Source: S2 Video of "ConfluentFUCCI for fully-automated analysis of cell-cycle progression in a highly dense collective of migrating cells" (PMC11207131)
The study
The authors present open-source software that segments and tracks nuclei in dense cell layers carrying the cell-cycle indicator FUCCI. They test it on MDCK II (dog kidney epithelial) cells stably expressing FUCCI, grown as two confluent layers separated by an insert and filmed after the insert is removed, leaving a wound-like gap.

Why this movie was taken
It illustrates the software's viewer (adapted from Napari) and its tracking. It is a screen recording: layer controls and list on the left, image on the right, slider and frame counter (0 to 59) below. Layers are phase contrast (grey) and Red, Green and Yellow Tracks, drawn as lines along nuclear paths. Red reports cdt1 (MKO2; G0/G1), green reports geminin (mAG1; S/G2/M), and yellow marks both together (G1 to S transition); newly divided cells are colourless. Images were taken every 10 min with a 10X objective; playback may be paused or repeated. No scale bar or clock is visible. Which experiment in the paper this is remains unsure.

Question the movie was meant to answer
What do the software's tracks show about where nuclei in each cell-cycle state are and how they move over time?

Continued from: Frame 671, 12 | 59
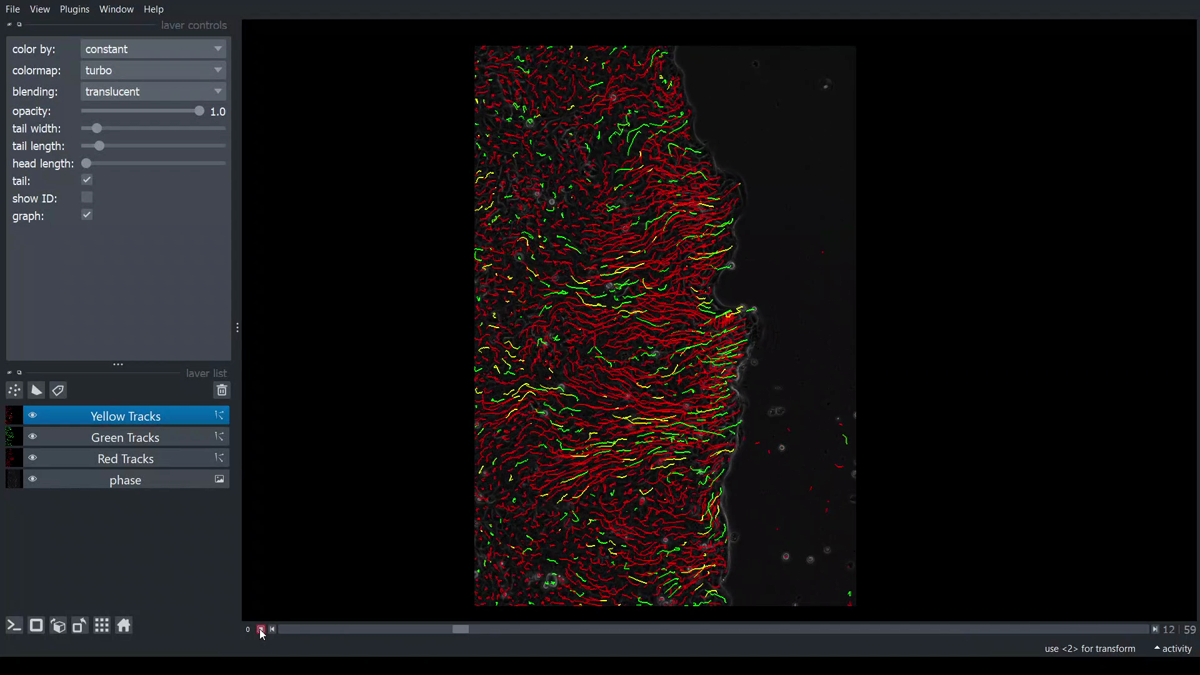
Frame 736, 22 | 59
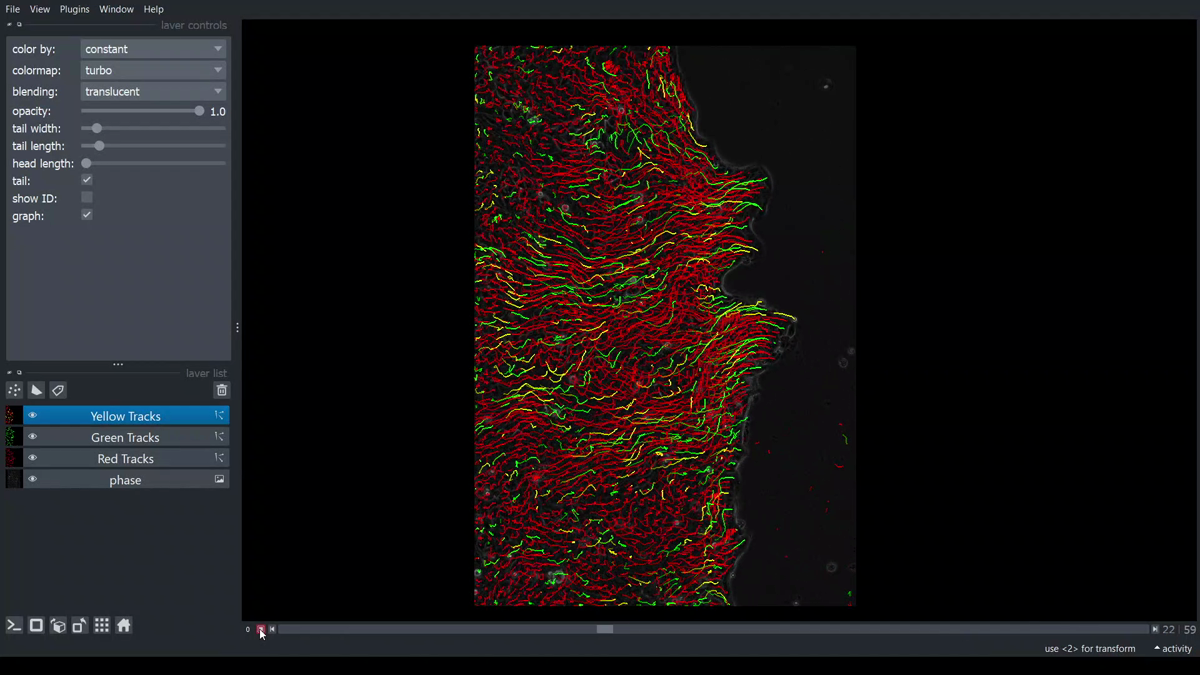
The lower bulge becomes a true finger over this 100 minutes as its notch-facing corner outpaces the edge around it. The notch floor gains only a small fraction of the tip's advance, so the recess deepens mainly because its neighbours move.

Cells feed the finger from a widening area: nuclei below it, which earlier headed mostly toward the gap, progressively turn to run along the margin and then curve into the finger. Tip traction relayed through junctions, with an actomyosin-restrained edge deflecting cells sideways, would produce this turning. Nuclei also converge along the upper margin, while a shallow dent splits the upper bulge into two lobes, suggesting several pulling sites there.

Long paths now reach the far side of the field. They partly lengthen because more time is drawn, since the far interior keeps roughly its earlier pace. Nuclei in the middle of the layer have slowed their advance toward the gap by about half while turning sideways, so flow is already being redirected toward the finger.

A double-positive track reaches the lower tip, but it ends at a bright, round body that carried a geminin track earlier in this interval. This may be a rounded cell carried on the edge, with an unreliable cycle label, rather than a leader, so it does not link cycle state to leading.

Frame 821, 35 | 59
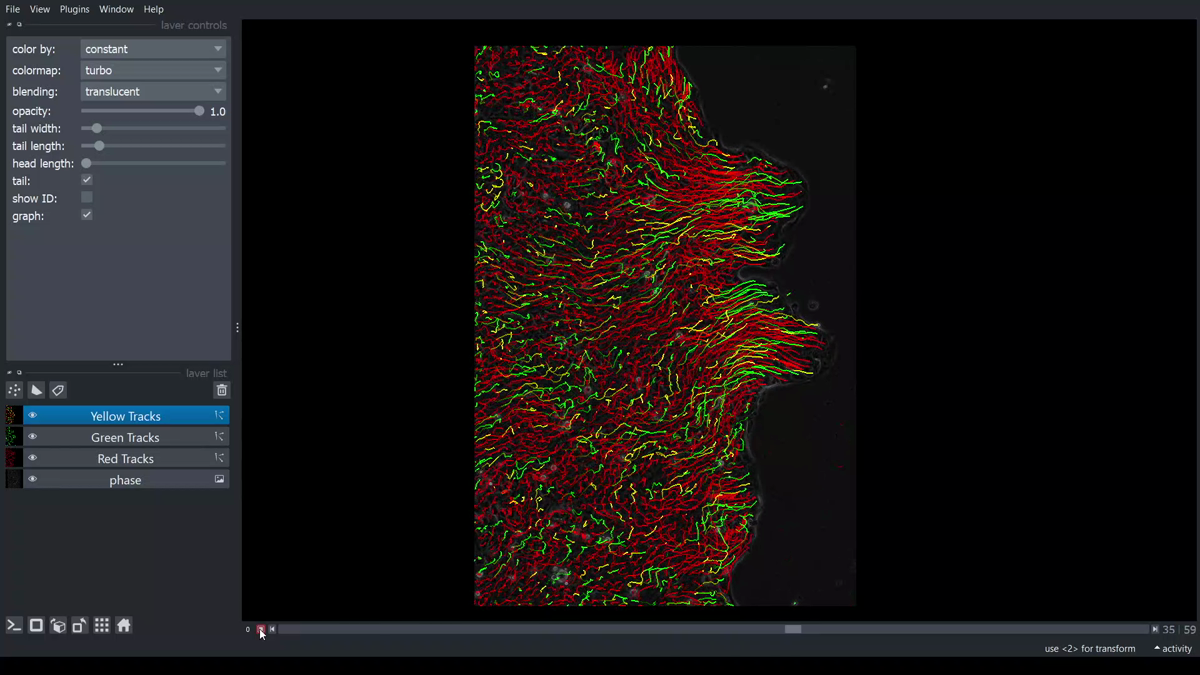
The sheet is shifting from broad flow to local outgrowth. Over about 130 minutes, both fingers advance steadily while long parallel paths deep in the layer gradually give way to shorter, disordered ones. The newest path segments shorten too: drift in the far interior falls to roughly a third of its earlier pace, most of it by about 28. Interior cells have probably relaxed their compression or lost the tension relayed through junctions, although state changes also cut tracks.

The notch narrows mainly because its flanks converge: nuclei on the lower finger's upper side fan into it, while its floor gains less than half of the tips' advance. Sideways crawling, perhaps helped by a contracting actomyosin edge, would do this. The upper bulge's dent also partly fills with geminin-positive cells.

Farther down, nuclei that ran along the margin turn outward and build a small third bulge, mostly between 22 and 28, before it pauses. The slow lower edge could therefore still polarize, even as the recess beside it comes almost to rest.

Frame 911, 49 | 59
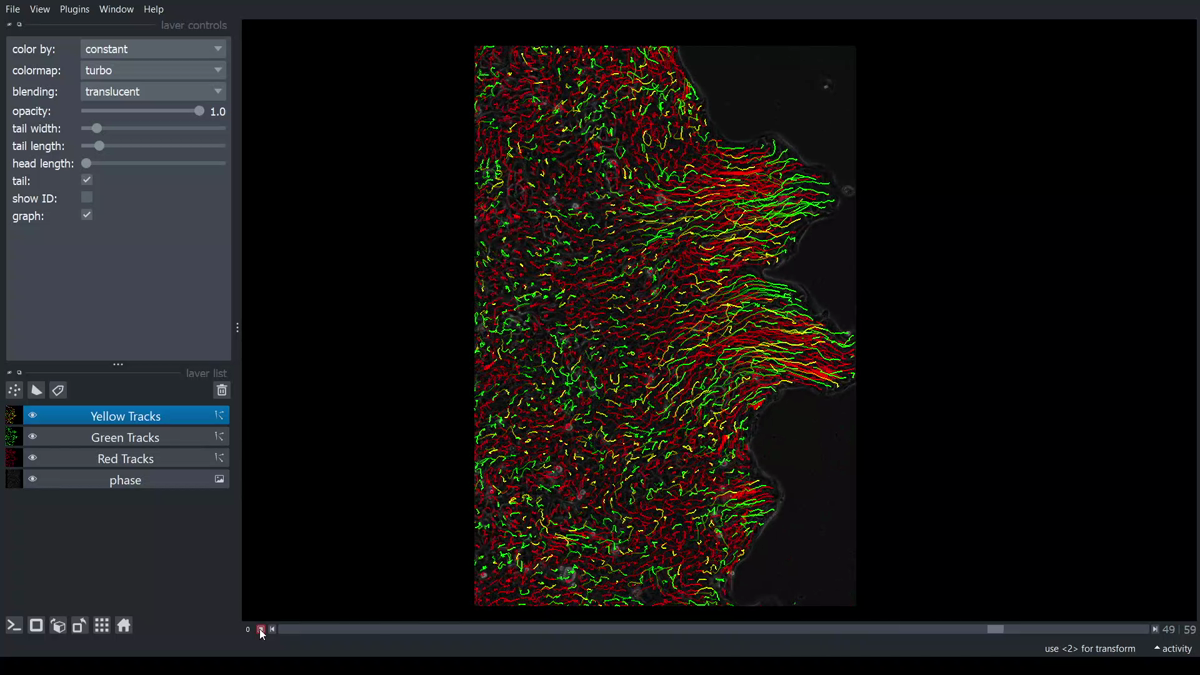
The sheet now closes its notch from the inner end while the wider recess stays held. Over this interval the notch floor gains nearly as much ground as the upper tip. It holds still for the first half hour, then from about 38 advances steadily and as fast as the tip. Flank cells probably meet and zip together, perhaps helped by actomyosin shortening the tightly curved edge. The broad recess below the lower finger barely moves, although the third bulge beyond it sharpens into a real protrusion.

Long parallel paths now survive mainly in the fingers and at their bases. The viewer drops positions older than about five hours, and the newest interior segments are short as well, so the interior has truly slowed, as if traction no longer reaches deep, although state switches also cut tracks.

Geminin-positive nuclei fill the upper front, with a cdt1-positive group just behind, while the lower finger leaves the field with its cdt1-positive core. Two leading regions therefore differ in cycle state yet both advance.

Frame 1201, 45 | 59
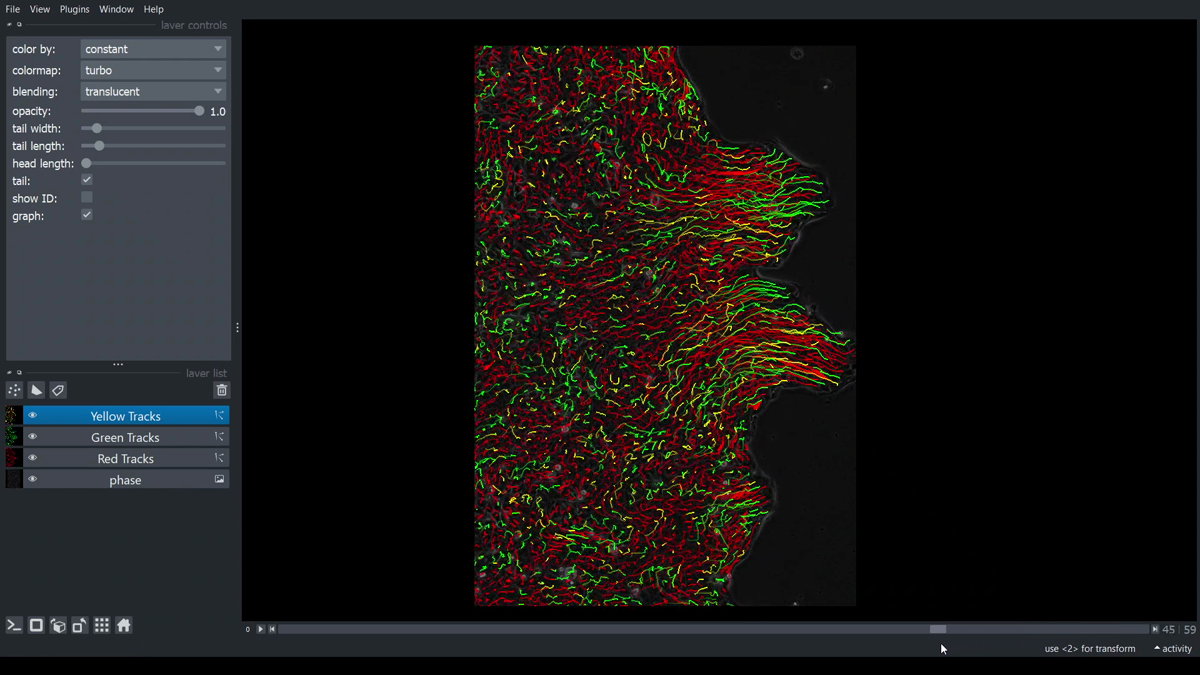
The sheet has not pulled back: after playback ran on to about time point 56, the viewer was moved back to 45, so the shorter fingers are an earlier state.

Read in true order, these roughly two hours add little to the loss of long-range flow. At 45, cdt1-positive nuclei behind the notch and lower finger still show long, bending, nearly parallel paths; by 56, paths there are shorter and more broken. The viewer draws about five hours of movement, fading with age, so the long paths at 45 mostly record earlier, faster flow. The newest segments show interior nuclei already drifting at only about a quarter of the fingers' pace at 45, with no clear further drop by 56. Traction therefore seems confined near the fingers throughout, while more frequent double-positive and geminin tracks mean that G1-to-S switching also cuts cdt1 paths.

The notch floor gains roughly two-thirds as much ground as the upper tip, and the recess below the lower finger much less. A dense cdt1 knot grows where that finger leaves the field, supporting linking errors.

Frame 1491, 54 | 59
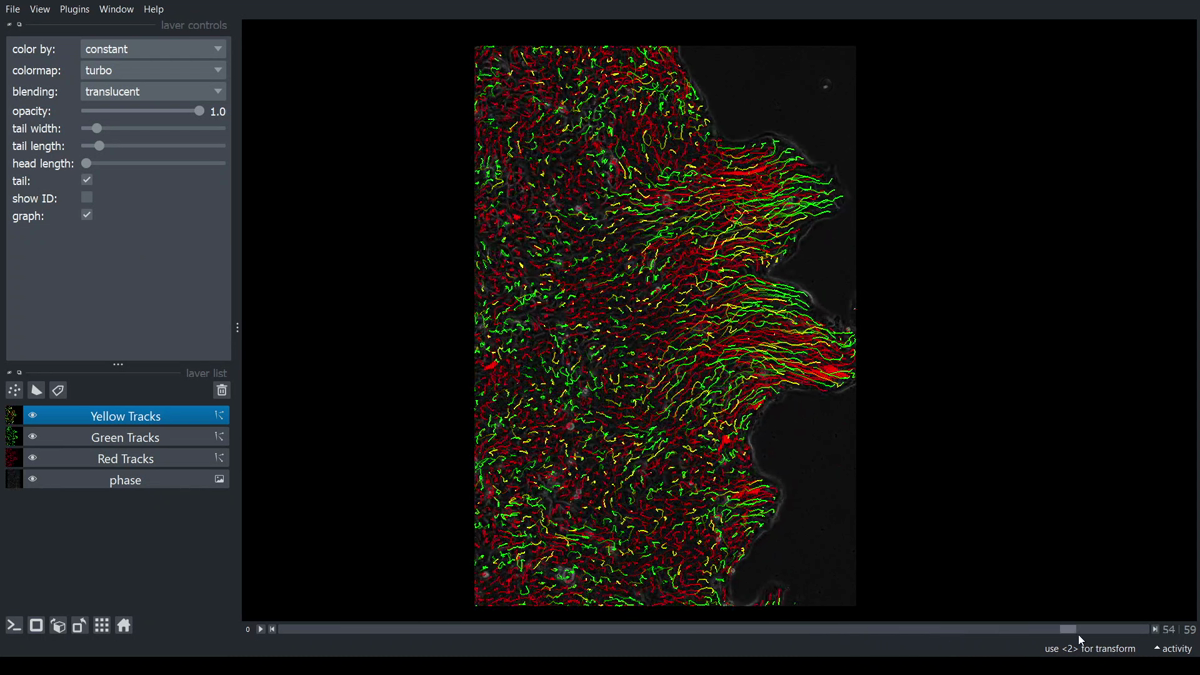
The sheet has not reversed. The viewer was dragged back to about time point 37 and then forward to 54, so the brief shrinking of the fingers is not retraction.

In true order, these nearly three hours show two concave edges behaving differently. The notch floor gains about as much ground as the upper tip, whereas the recess below the lower finger hardly moves and the third bulge grows beside it. The notch has advancing cells converging from both sides and the recess is wider, so closure by flank cells, perhaps with actomyosin shortening the tight arc, fits better than a uniform brake on concave edges.

Geminin-positive nuclei spread from one cluster across much of the upper front, and double-positive tracks become common toward the notch. This suggests local G1-to-S progression as well as transport, although it does not identify stretch as the cause. The lower finger keeps its cdt1-positive core.

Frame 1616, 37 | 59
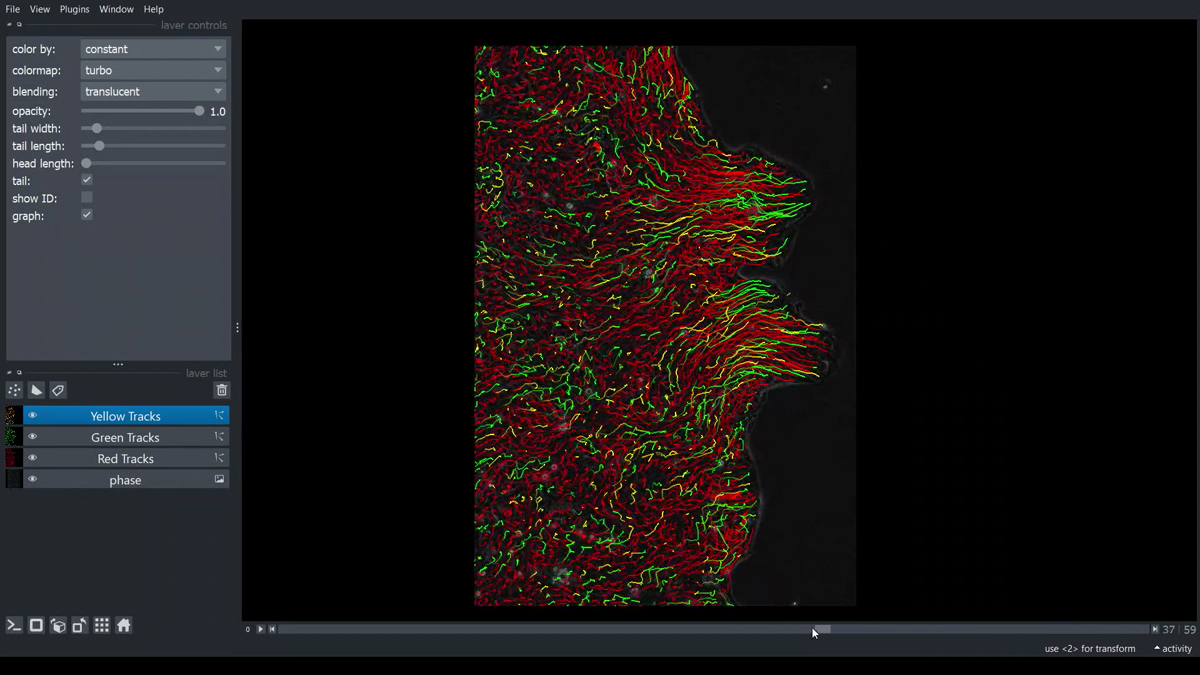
The sheet has not retracted: the viewer ran on to the last time point and was then dragged back to 37, so the shorter fingers are an earlier state.

Read in true order, the fingers lose their sideways supply. At 37, cdt1-positive nuclei along the upper margin still show long, steep paths toward the upper finger, and nuclei beside the lower recess curve into the lower one. Drawn paths reach back about five hours, and the newest segments show that the steep flow along the upper margin has already faded at 37. Beside the recess, nuclei keep leaning toward the lower finger for another hour or two, then lose that direction by 54. Paths within the fingers stay long. Tip traction probably no longer turns so many flank cells, or those cells have relaxed their crowding; state switches also shorten cdt1 paths.

The upper front is already geminin-rich at 37. Over these hours the cdt1 share of its paths falls modestly, from about four-tenths to three-tenths, while double-positive paths become about twice as common, mainly on the notch side, as the finger keeps advancing. Local G1-to-S progression would explain this, but cells overtaking one another or arriving from behind are not excluded.

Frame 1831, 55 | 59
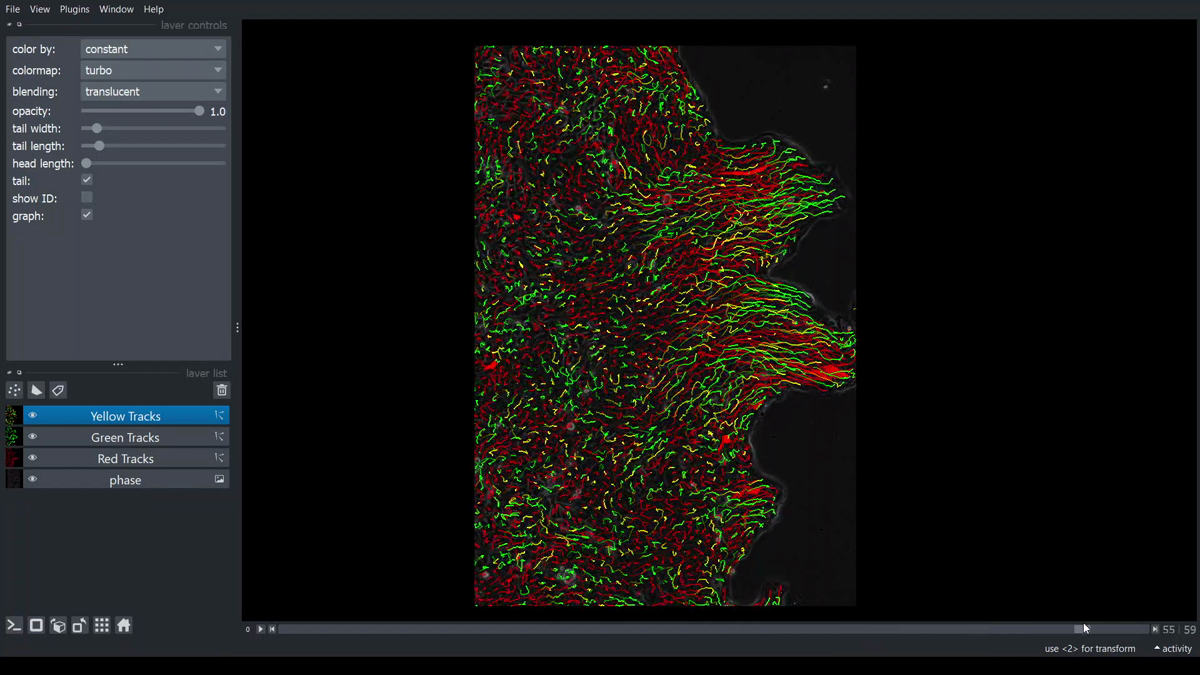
The sheet has not retracted and regrown: the viewer was moved back to about time point 34 and then forward to 55.

In true order, over these three hours nuclei inside the fingers keep moving coherently in every cycle state, while interior nuclei stay slow. The interior had already lost most of its drift by 34, so the long paths still drawn there are largely the record of earlier flow, and they disappear as old positions drop out. All three states move at about the same mean pace within the fingers, and all three at about a quarter of it in the interior. State switching alone would not explain that contrast, so lost long-range pull or relaxed crowding is likely.

The small third bulge now pushes out with a geminin-rich fan where cdt1 dominated before, and the upper front also shifts toward geminin and double-positive cells. Two separate outgrowths thus shift toward S/G2/M, perhaps because spreading cells pass G1-to-S, though rearrangement could contribute. The lower finger's cdt1-positive core is not pure: double-positive and geminin-positive streams run through it, and some reach its tip near 46 before the front leaves the field.

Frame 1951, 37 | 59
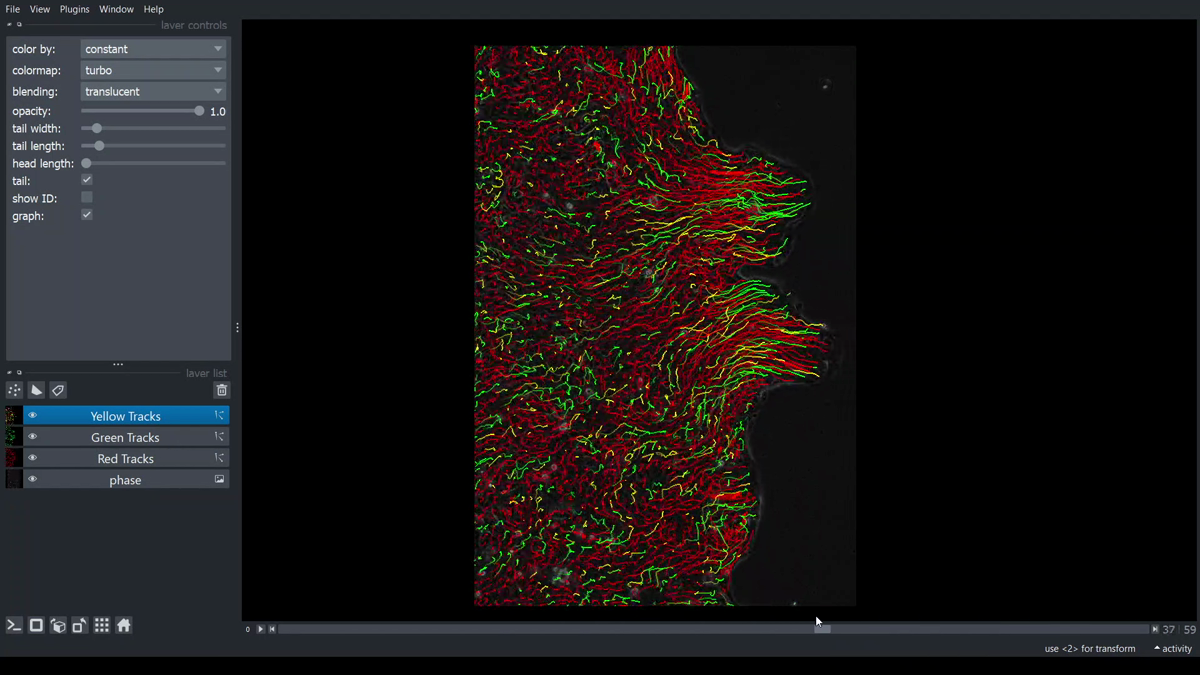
The sheet has not retracted: the viewer ran on to the last time point and was then moved back to 37, so the shorter fingers are an earlier state.

In true order, the later hours bring a shift toward S/G2/M across the layer, not only in its outgrowths. At 37, cdt1-positive tracks pack the interior; by 55 to 59 they are sparser, with short double-positive and geminin-positive tracks scattered among them, even far from the margin. Part of this is display, because tracks at 37 still include hours of earlier, faster movement. Yet the cdt1 share of freshly drawn path also falls, from about half to about four-tenths, so G1-to-S progression is probably widespread. Spreading in the outgrowths cannot be its only cause: density relief reaching the interior during the earlier deep flow, or a shared stimulus such as fresh medium, would also fit.

The third bulge gains about 60% as much ground as the upper tip while its neighbouring recess barely moves. The separate cell group enters only after about 46.

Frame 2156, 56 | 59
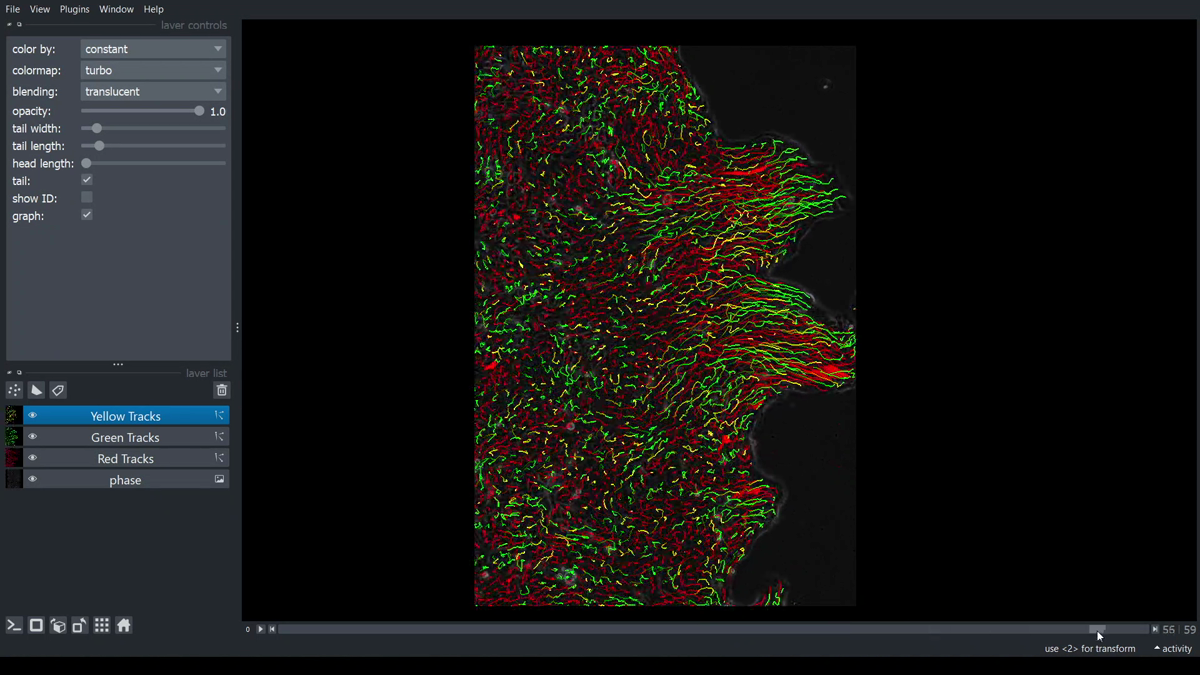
The sheet has not retracted: the viewer was moved back to about time point 30 and then forward to 56.

In true order, the pictures lag behind the loss of deep flow. At 30, cdt1-positive nuclei behind the lower finger and recess show long, nearly parallel paths far into the layer; by 37 to 39 many of these are short and crooked. The viewer draws about five hours of fading path, so those at 30 record movement since the start. The newest segments show that far-interior drift is already low by 30 and stays at about a quarter of the fingers' pace through 56. The slowing is therefore real, but earlier than the vanishing of long paths suggests.

The cdt1 share of newly drawn interior path falls gradually over these hours, from about two-thirds to under a half, so the cycle shift extends well beyond the slowing; where it began relative to the slowing is not resolved. Both fingers keep advancing after their deep supply weakens, so they are probably driven mainly by traction at and near their fronts, not by a decompressing interior pushing from behind. The rise in S/G2/M could be a delayed response to density relief from the earlier flow, but a shared cell-cycle stimulus remains possible.

